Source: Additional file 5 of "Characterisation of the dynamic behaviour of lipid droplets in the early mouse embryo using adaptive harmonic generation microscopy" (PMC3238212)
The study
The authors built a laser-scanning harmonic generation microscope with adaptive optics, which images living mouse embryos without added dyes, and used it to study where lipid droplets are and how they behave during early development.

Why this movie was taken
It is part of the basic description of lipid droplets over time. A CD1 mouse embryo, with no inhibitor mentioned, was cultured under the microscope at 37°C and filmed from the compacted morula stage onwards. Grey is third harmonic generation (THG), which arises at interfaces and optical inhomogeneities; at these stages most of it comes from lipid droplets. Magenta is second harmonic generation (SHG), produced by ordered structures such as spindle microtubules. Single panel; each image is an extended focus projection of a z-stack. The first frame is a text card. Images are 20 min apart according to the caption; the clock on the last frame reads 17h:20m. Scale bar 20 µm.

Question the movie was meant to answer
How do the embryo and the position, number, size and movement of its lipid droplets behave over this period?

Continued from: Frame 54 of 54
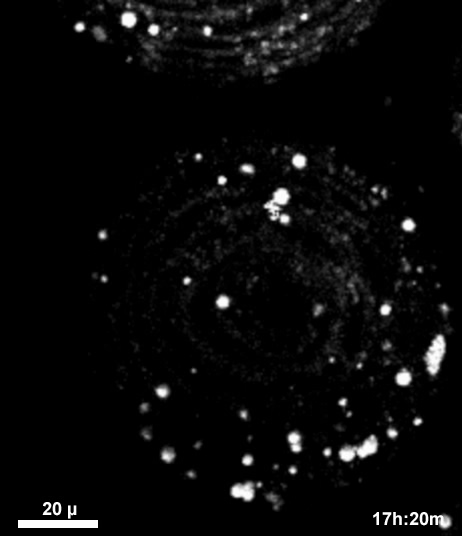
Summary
The embryo's blastomeres inherit the egg's lipid droplets as stores of fuel and membrane lipid, then divide, seal an outer layer and pump up a blastocoel. At the start, several hundred THG-bright droplets, mostly 1–2 µm, filled a compacted morula about 65–70 µm wide. One edge cell probably divided at 0 h 20 min; from 2 h 20 min to about 5 h, brief SHG patches and lines marked probable spindles in a partly synchronous division wave, with stragglers to about 6 h. The embryo swelled slightly during the wave and tightened again at 4 h 20 min. Droplets thinned out before any cavity was evident. From about 7 h 20 min the embryo cavitated: an optical section of the same embryo shows two fluid spaces that became one by 8 h 20 min. Outer cells probably pumped ions inward and water followed, so the droplet-poor zone reached about 45 µm by 9 h 40 min, crowding most droplets toward the opposite pole. The embryo widened to about 86 µm by 12 h, lost about 30% of its cavity area in section between 12 h 40 min and 13 h 00 min, refilled by 14 h 20 min and stood at about 90 µm at 17 h 20 min.

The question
The movie answers partly. Position is clear: droplets span the morula (frames 2–25), then shift to the thin rim and the pole opposite the cavity (27–38), before that crescent thins (after frame 46), partly because lipid probably left the imaged depth. Number falls clearly, from about 270 bright bodies at 0–2 h to 160 at 6 h, 110 at 9 h and about 65 at the end, although overlap and limited depth make counts approximate. Size rises mainly in the first four to five hours, from about 1.9 to 2.3 µm for a typical body, then stays level, and tight clusters exaggerate it. Movement is answered least: groups form and disperse within 20 min (frames 13–18), too fast to track single droplets. Fusion, lipid transfer and consumption cannot be separated, but later loss without growth is not explained by consolidation alone.

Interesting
1. Droplets cluster without merging. The right-edge oval at 6 h 40 min later resolved into two droplets, and a grainy 10 µm body remains at 17 h 20 min; another movie of this study follows a granular aggregate that changes shape for hours while staying together. Surface proteins may hold monolayers apart. Clustering is fairly certain, its cause a guess. Test: image every 10–30 s with a lipid dye, and deplete perilipins.

2. Much of the thinning precedes cavitation and accompanies or follows the division wave: about 40% of bright bodies are lost between 3 and 7 h. Mitosis might bring droplets together, or lipid might be burned to prepare for ion pumping. The timing is fairly sure, causation unknown, and one embryo cannot separate them. Test: measure total droplet volume in 3D while blocking division or fatty-acid oxidation.

3. The blastocyst lost and regained fluid at 12 h 40 min–14 h 20 min, just after a rounded cell bulged into the cavity and paired SHG marked a probable spindle in its wall. Mitotic rounding could open a brief leak. The shrinkage is fairly certain, since cavity and outline shrink together; the link to division rests on one episode. Test: film cavity volume with a membrane and a chromatin marker, and add a fluorescent tracer to the blastocoel.

